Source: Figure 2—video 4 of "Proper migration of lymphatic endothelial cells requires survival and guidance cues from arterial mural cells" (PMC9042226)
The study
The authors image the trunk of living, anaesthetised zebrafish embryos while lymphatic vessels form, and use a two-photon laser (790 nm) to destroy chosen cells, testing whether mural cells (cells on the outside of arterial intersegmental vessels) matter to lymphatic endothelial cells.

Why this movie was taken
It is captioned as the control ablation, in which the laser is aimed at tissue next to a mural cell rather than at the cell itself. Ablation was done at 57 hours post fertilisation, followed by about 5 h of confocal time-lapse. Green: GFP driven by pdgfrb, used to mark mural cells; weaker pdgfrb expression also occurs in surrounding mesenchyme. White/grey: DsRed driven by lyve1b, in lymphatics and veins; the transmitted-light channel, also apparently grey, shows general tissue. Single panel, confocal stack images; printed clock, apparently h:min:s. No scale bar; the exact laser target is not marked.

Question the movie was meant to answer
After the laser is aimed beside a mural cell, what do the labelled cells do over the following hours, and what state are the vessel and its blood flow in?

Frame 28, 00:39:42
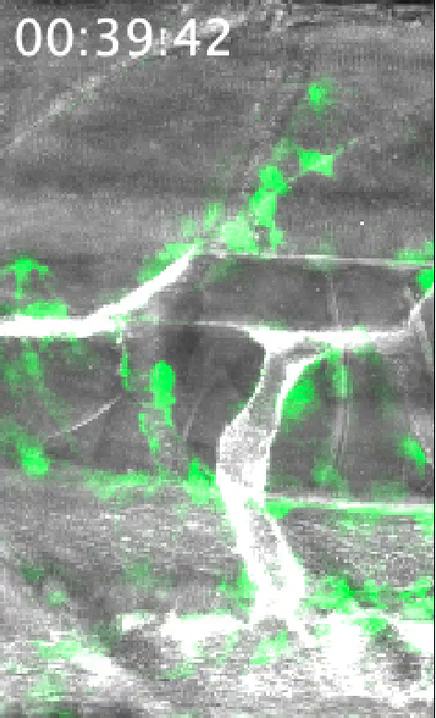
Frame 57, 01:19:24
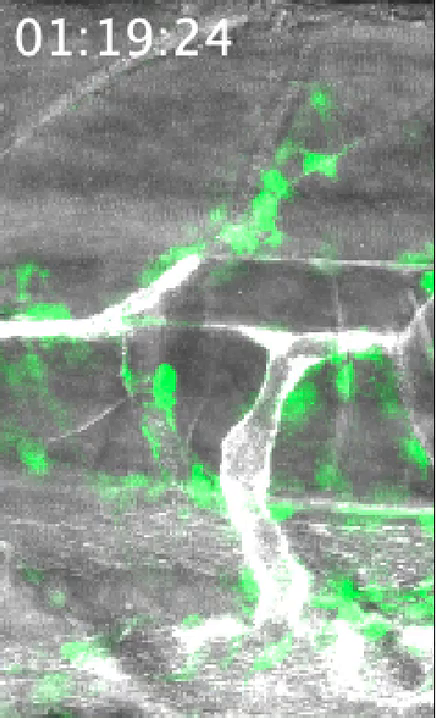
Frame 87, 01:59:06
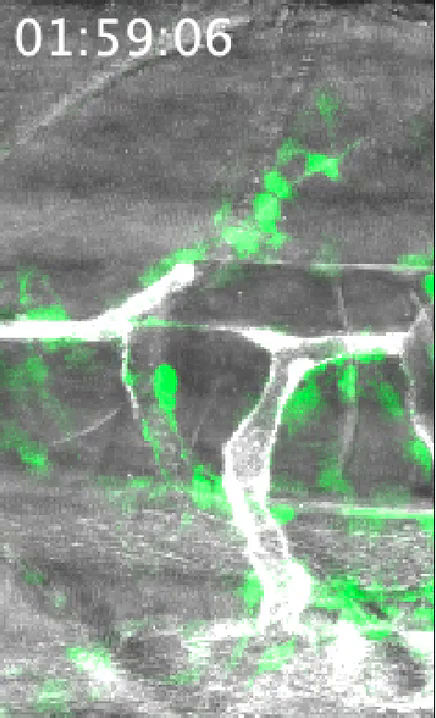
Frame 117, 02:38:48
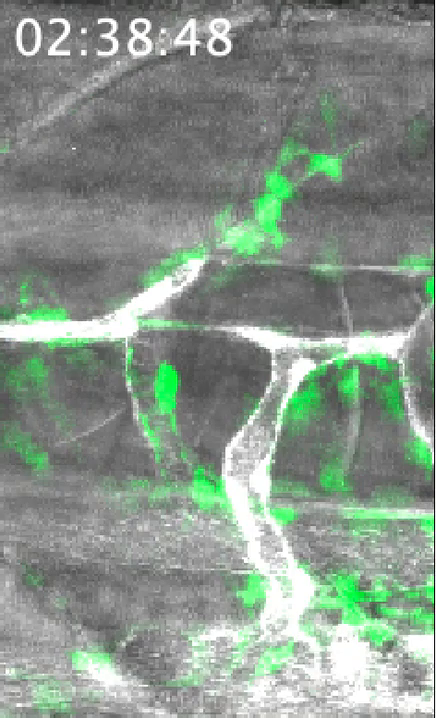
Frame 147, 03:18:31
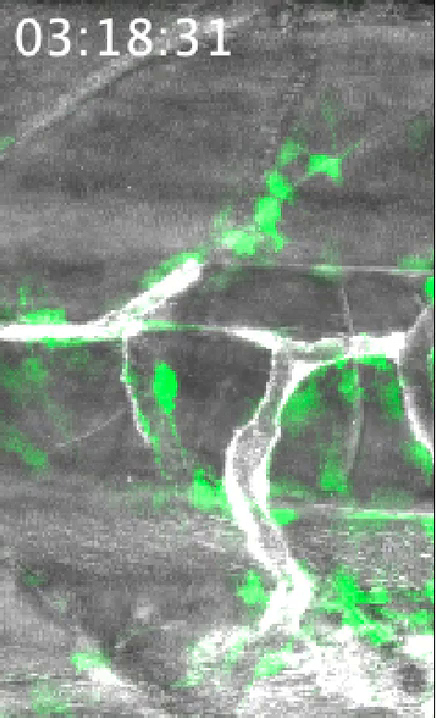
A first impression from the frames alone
A dorsal pdgfrb-positive cell vanishes abruptly in a movie captioned as the control. Seen: the thin pdgfrb-positive cell along the grainy arterial track is present at 00:09, absent at 00:19 and does not return, while pdgfrb-positive cells beside it stay sharp. Inference: this is delayed laser-induced rupture with GFP loss, so the movie may really be the mural cell ablation with its caption swapped. If the caption is right, the 'control' shot killed a mural cell nearby. Either reading changes how the control should be used.

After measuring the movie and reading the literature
Supposed control movie actually shows the laser-killed cell
In one embryo, a thin vessel-wrapping cell disappears between 10 and 20 minutes into a movie captioned as the unharmed control, and the paper's own figures label this same field as the one where such cells were destroyed, so the captions of two movies appear to be swapped.

What cannot be tested comes first: there is no death marker, no z-stack and no record of laser coordinates, so the cause of the loss is inferred. Everything below rests on one cell in one embryo.

The first reader saw a thin pdgfrb-positive cell vanish beside the artery in a movie captioned as the control. That is real. Its green signal is 31 at the first two time points and 1.5 at the third, 0:19:51, and does not return. It is the largest single-step loss of green in the movie, although a gain of similar size occurs elsewhere one step earlier. The image does not jump. The bright chain of cells stays constant, but the reader was wrong that all neighbours do: a dorsal cell and a basal patch fade over hours, and haze across the vessel drops in the same step.

The suspicion of swapped captions is right, and the paper settles it. All three other labels agree: Figure 2—figure supplement 2A and Figure 2F print this field as 'Ablated', and Figure 2—video 2, captioned mural cell ablation, is the same field by matching in both colours. Figure 2—video 1, captioned control, matches video 3 in green. The sprout stalls in the first field and climbs in the second. An off-target control shot that killed a mural cell therefore has almost no support. Enlarged, Figure 2F even shows a strand where the cell's lower end lies at 0 h and not at 1.65 h.

What the vanishing means is less certain. The upper ablating-site arrowhead falls on the cell in three of three panels, the lower one in none (transferred by hand), so the cell was probably a target. It kept its GFP into the recording and lost it within one interval. Membrane failure is the likeliest account. The chief rival is a small depth change. Video 2 weakens it: it is a different projection of the field, yet it loses this cell at the same step while almost nothing else changes (3 of 117 blocks with large drops, all on the cell). A cell at the edge of the acquired stack could still escape both.

Delayed disappearance of a laser-hit pericyte is already described in a mouse protocol, and apoptotic ablation is slower, hours to days. Grain in the arterial track keeps changing after the loss, consistent with the stated intact flow.

This is a useful correction for anyone reusing the movies, not new biology. Deciding test: the raw z-stacks and laser coordinates, with scans each minute after the shot and a dead-cell dye.

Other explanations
1. The caption is right and a control shot killed a nearby mural cell: about 2%. Against: 3 of 3 other labels in the paper.
2. The cell left the imaged depth: about 12%. For: slow fading of the dorsal cell and basal patch, and the haze across the vessel dropping in the same step. Against: video 2 is a visibly different projection (floor-plate box 117 there, 0 here; horizontal green line 100 against 42-48), yet loses the cell at the same step and almost nothing else. Not excluded if the cell lay at the edge of the acquired stack.
3. Bleaching: about 2%. Against: a step, with neighbours kept.
4. The cell moved or rounded up: about 4%. Against: largest gain in that step is 357 px, integral 7,118.
5. An unintended casualty beside the true target, within the ablated field: about 12%, because only the upper arrowhead fits.

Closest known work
PMC9042226 (source, opened): same field, correctly labelled 'Ablated' in two figures and in video 2. Left as new: only that the captions of videos 3 and 4 disagree with them, and the timing of the loss.
PMC9205398 (opened), nearest for the timing: two-photon ablation of single mouse brain pericytes. Same: fluorescence is usually lost by 5 min, but in some cases the cell is only dimmer and does not disappear until a later imaging time point; sham shots beside a cell should not kill it. Differs: mouse cortex. Left as new: one zebrafish trunk example with a 10-20 min bracket.
PMC5501159 (opened): describes earlier two-photon ablation as rupturing cells, unlike dye-mediated apoptosis (from about 2 h; zebrafish hair cells 1-6 h; pericytes 2-3 days). Differs in method and cell type.

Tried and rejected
Drift or a splice at the loss step: shift 0.1 px or less, correlation unchanged. Bleaching: step, not decay. Relocation: no matching gain. A similar loss in the control field: none at the vessel-side cell. Depth change: tested with video 2's different projection and weakened, not excluded. Flow arrest: grain in the arterial track changes between time points about twice as much as adjacent tissue before and after the loss (7.4 against 3.2 at first, 6.5 against 3.0 at the end), consistent with continued flow; 10-min sampling gives no speed. Tip tracking in the main movie and video 3 jumps because of transmitted-light grain (main 223-266), so only videos 1 and 2 are relied on.

